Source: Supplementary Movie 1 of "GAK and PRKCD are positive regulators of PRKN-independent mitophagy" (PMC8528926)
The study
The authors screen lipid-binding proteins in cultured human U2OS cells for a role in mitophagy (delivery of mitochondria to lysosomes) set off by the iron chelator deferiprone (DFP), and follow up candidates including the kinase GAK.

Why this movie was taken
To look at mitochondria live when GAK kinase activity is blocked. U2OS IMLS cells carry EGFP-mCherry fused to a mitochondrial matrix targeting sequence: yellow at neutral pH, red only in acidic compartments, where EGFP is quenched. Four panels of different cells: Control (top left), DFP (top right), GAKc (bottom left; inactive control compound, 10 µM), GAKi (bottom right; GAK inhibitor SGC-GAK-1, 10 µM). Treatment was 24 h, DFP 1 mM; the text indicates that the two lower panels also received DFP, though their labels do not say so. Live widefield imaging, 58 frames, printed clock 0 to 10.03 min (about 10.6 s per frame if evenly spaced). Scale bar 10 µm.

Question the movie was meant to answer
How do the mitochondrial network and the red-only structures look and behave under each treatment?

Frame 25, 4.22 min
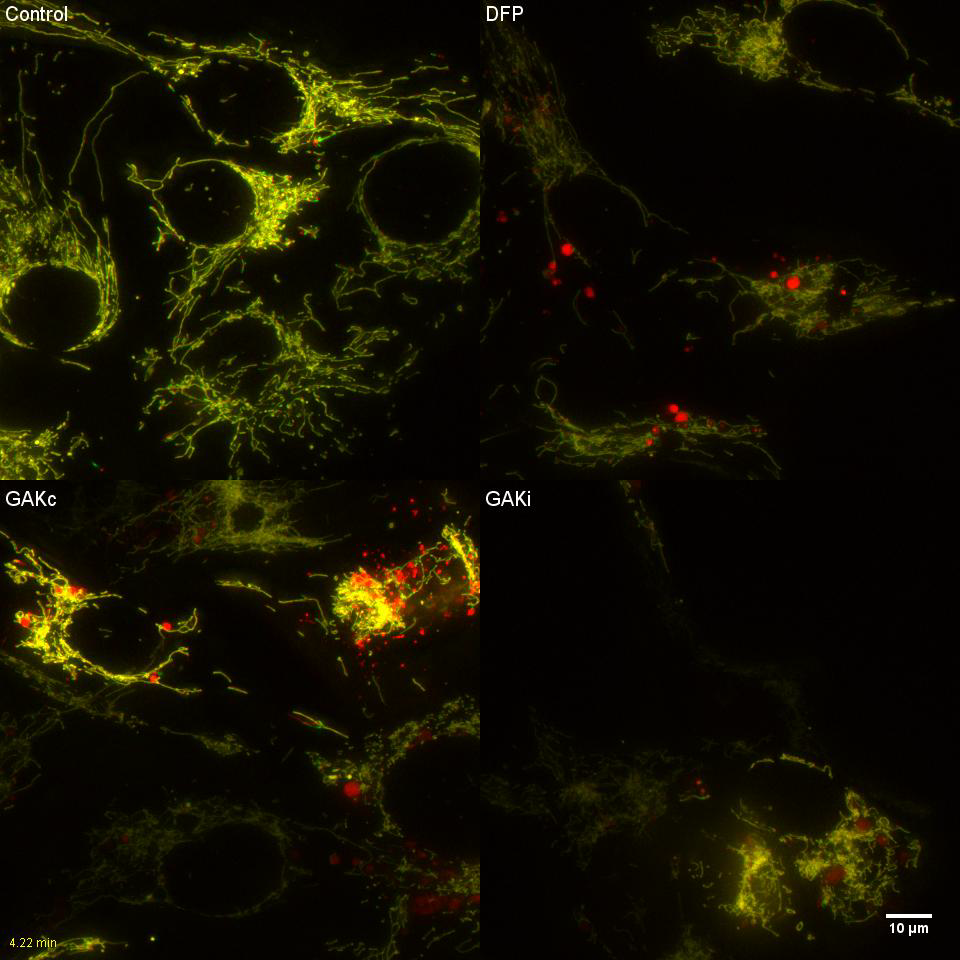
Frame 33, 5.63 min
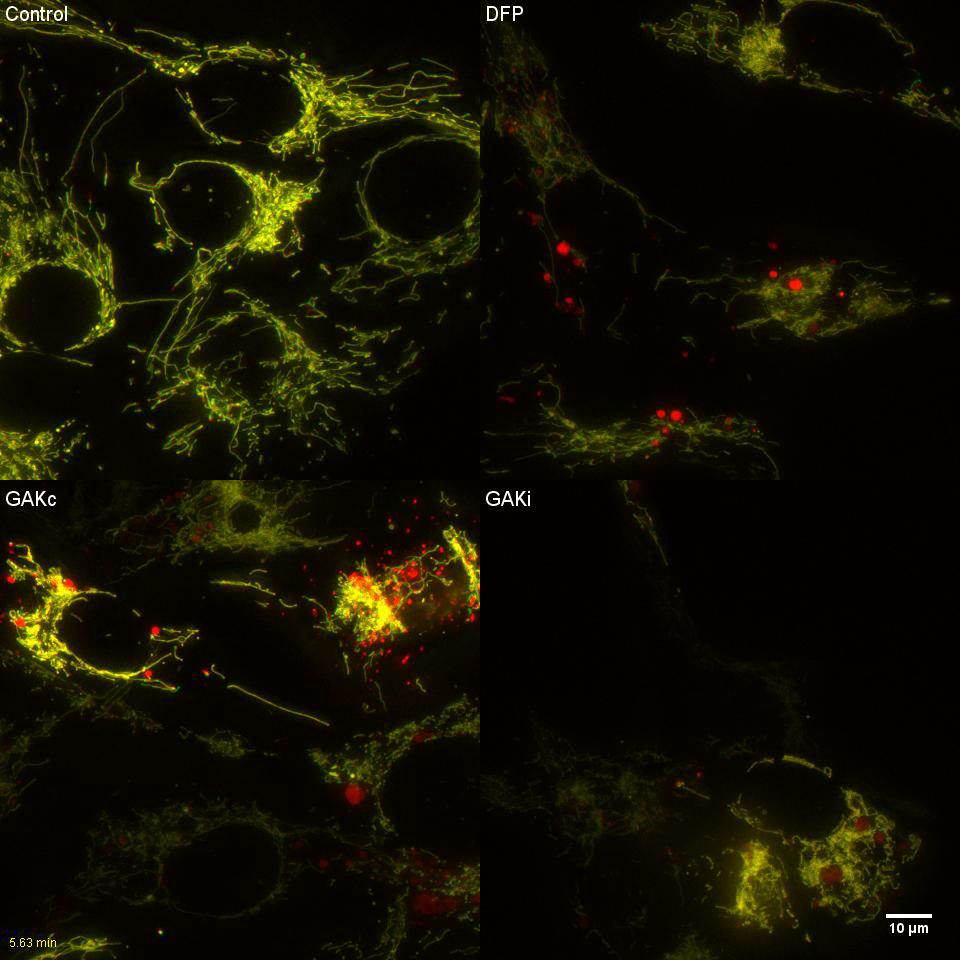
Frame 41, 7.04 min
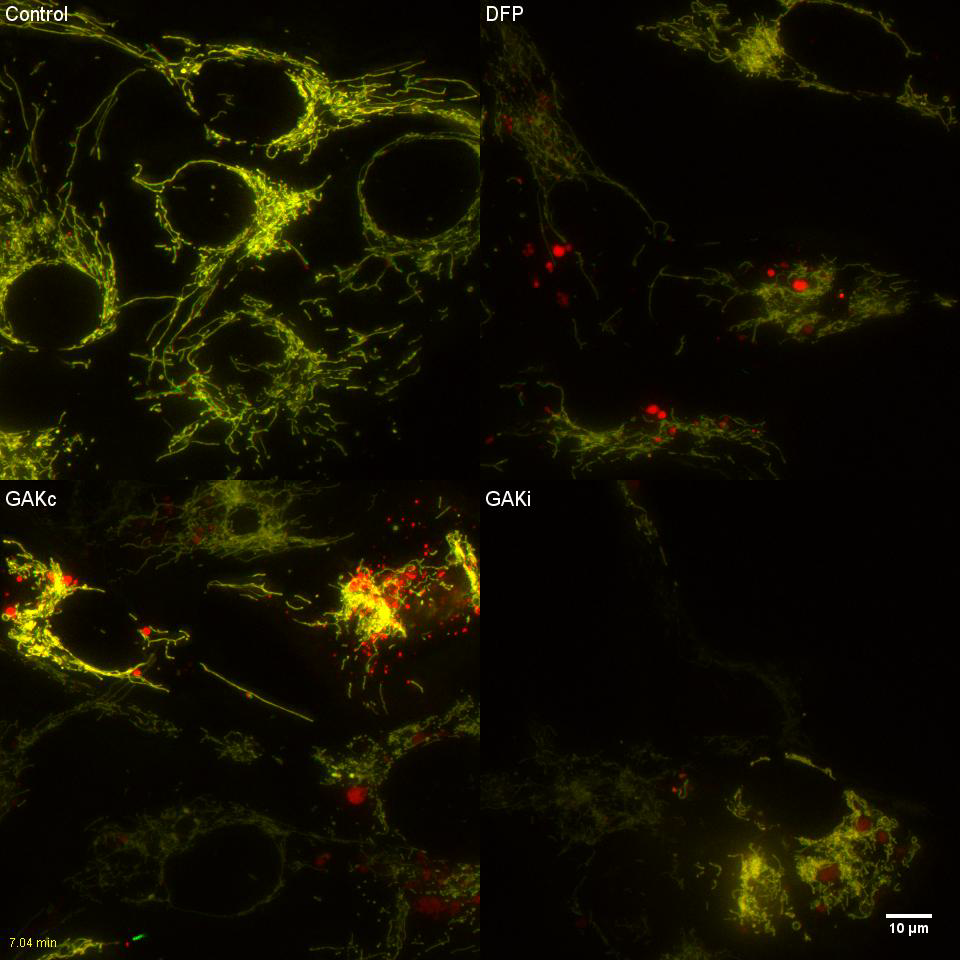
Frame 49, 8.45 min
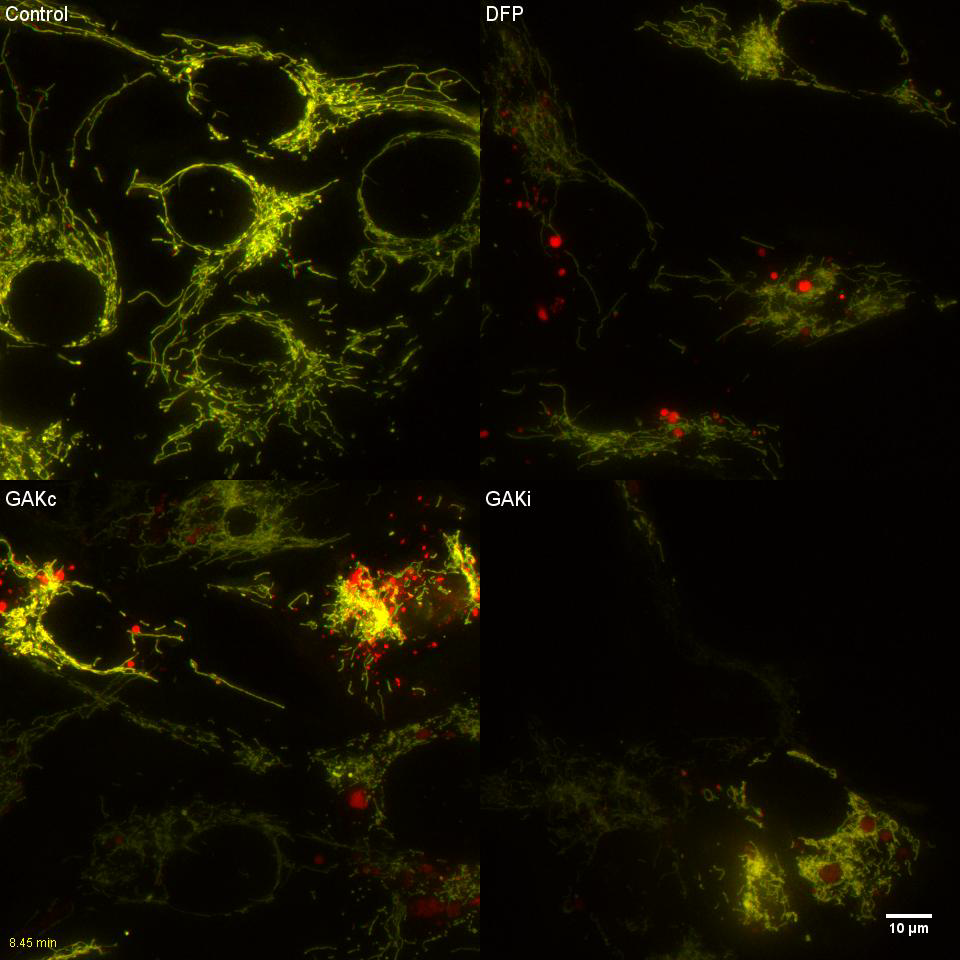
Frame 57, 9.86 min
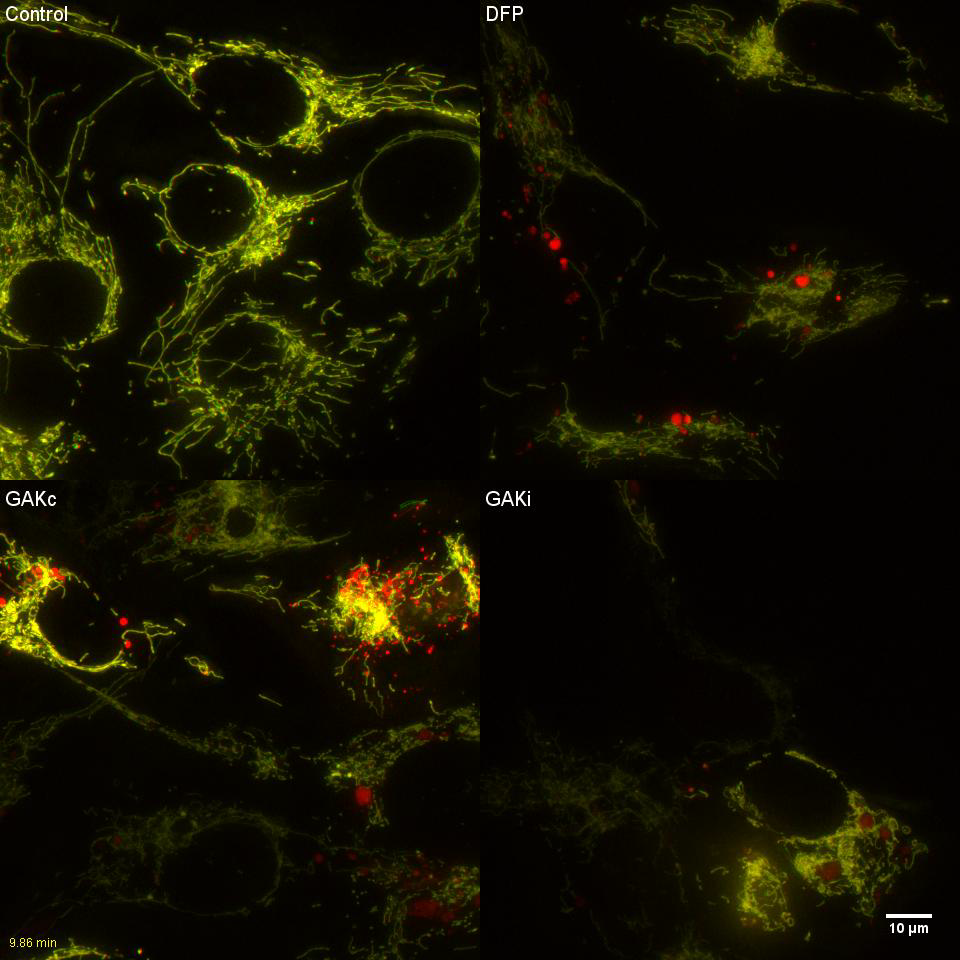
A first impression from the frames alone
A retracting cell tail may explain the straightening, sliding, buckling and coiling of the long mitochondrion. Seen: the folded mitochondrion springs straight just after 4.22 min. The left cell, nearly still until then, starts a steady drift by about 5 min. The mitochondrion slides the same way, its rear advances more than its front, it kinks, loses a short rear piece near 9 min, and the rest collapses into a coil. The notes treat these mainly as motor pulling, fusion and fission. Inference: if this mitochondrion lies in the stretched trailing process of the drifting cell, one mechanical event could link all the steps: stretching pulls it straight, then rear retraction compresses and buckles it. A compressed tubule would advance faster at the rear, as observed. The cell outline is not labelled, so ownership is a guess, and the piece left behind needs either fission or a residual process.

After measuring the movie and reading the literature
Long mitochondrion slides, coils and leaves a piece
Beside a slowly moving cell, one folded mitochondrion snaps straight, joins two others, slides towards the cell, loses its rear tip and bunches up; the cell's retreat may help carry it, but one push by a retracting cell tail does not fit the snap or the final bunching.

What cannot be tested comes first: nothing here labels membrane, microtubules or motors, and the sequence was seen once, in one mitochondrion beside one cell. Its cause is untested.

What is seen is as the first reader described. In the GAKc panel a folded mitochondrion opens at frames 25-26 with no change of area (331 to 326 px) and then merges with two of two small fragments on its line. It slides towards the bright left cell, kinks at its front at frame 47, parts near its rear at frame 51, and bunches to 8.5 µm with its total signal kept. The nucleus speeds up at 3-4 min, rather earlier than stated and before the straightening, to about 1.3-1.7 µm/min. The stage did not move.

A retracting tail explains part of this. Both neighbouring fragments move cellward at about 1 µm/min once the cell drifts. Just before and during the buckling, frames 43-50, the front moves no faster than the nucleus (0.75 against 0.83 µm/min) while the rear comes in steadily at 3.32. That favours the first reader and counts against a motor pulling the front at that time.

As a single event it fits badly. The straightening tip covers 9.6 µm in about one frame interval, from a fold that had been stationary for frames 15-25. In frames 36-46 the front moves at 2.84 µm/min, twice the nucleus, and the rear is not measurably faster. After the gap the stranded piece hardly moves while the coil's free end advances at 6.7 µm/min, so nothing behind the coil is pushing it then. The rear also thins (green per length 322 to 173). I had read this as tension, but the stranded piece stays thin after the break, so tension is not shown.

I therefore favour motor-driven movement with slow carriage by the cell (about 50%), with late recoil of a tail next (about 25%) and the full single-event account at 15%. A rear faster than the front is published for motor transport, and force-driven breakage and strain-induced fission are known. The source paper's Figs 4 and 7 and Supplementary Figs 3 and 7 show no such event. What remains new is the combination, n = 1. A membrane and microtubule label with laser release of a tail would decide it.

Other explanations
(a) Tail retraction as one event: stretch straightens, then rear compression buckles (first reader). About 15%. For: drift onset (frames 18-24) precedes straightening (frame 26); same direction; steady rear with a slow front, frames 43-50, just before and during buckling. Against: the snap is too fast and starts from a fold whose centroid was stationary (-0.06 µm/min, frames 15-25); after the gap the rearmost piece stands still while the coil's free end moves at 6.7 µm/min, so nothing behind it is pushing then; rear thins. Lead-lag of rear steps against cell steps was inconclusive (|r| at most 0.31). 
(b) Tail retraction or recoil for the late slide and collapse only, with the piece left in a residual process; the straightening separate. About 25%. For: frames 43-50 speeds, sudden collapse, stranded piece. Against: faint haze lies along the path before, during and after, with no clear shortening; but it is 2-4 grey levels in compressed video beside another process, so weak. 
(c) The tubule lies in another cell, about 10%. Against: fragments on the same line fuse with the left cell's lower arm (frames 16-22); ownership is still inferred. 
(d) Artefact of stage, splice or bleaching, under 3%: frame differences continuous, reference cell stable, total signal kept.

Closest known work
Nearest, opened: PMC6013701. Rod-like mitochondria shorten in retrograde transport, rear tip about 30% faster than the leading tip, explained by dynein load sharing. Same: rear faster than front. Differs: small shortening of a rod; here a buckled and coiled tubule, the rear excess comes only from frames 43-50, and direction on microtubules is unknown. 
PMC10998583 (opened): tensile force draws thin tubules from mitochondria that break or retract, also in U2OS. Same: thin rear, separation. Differs: tubule from a bulky body; no cell drift. 
PMC5679753 (opened): mechanical strain, including migration over uneven surfaces, triggers fission in U2OS/COS7. Same: cell movement can divide mitochondria. Differs: external topography; no coil. 
PMC10008531 (opened): cytoskeleton bends mitochondria. Same kind of bending only. 
PMC9786993 (abstract only): migrasomes carry damaged mitochondria. Differs: none seen here. 
Left as new: the combined sequence in one mitochondrion beside a drifting cell, n = 1. No close match appeared in the searches made; the search covers only open titles and abstracts.

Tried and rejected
First lysosome tracking began about 20 px off target; repeated in a check, where the second track was lost late, so the nucleus was used. Lead-lag: tip noise 5 px exceeds cell steps 0.9 px; inconclusive. My earlier statements that both tips outrun the nucleus throughout the slide, and that thinning shows tension, did not survive a check and are withdrawn. The left cell's arm edge in frames 36-50 is invalid because the tubule enters the strip. Haze as a cell outline is only suggestive. Brightest-punctum tracking jumps between objects. Automatic count of curled tubules (Control 0/7, DFP 7/32, GAKc 13/38, GAKi 2/7 detections at six time points) merges neighbours and repeats the same objects; not used. Phase correlation on the cell region mixes shape change with motion.

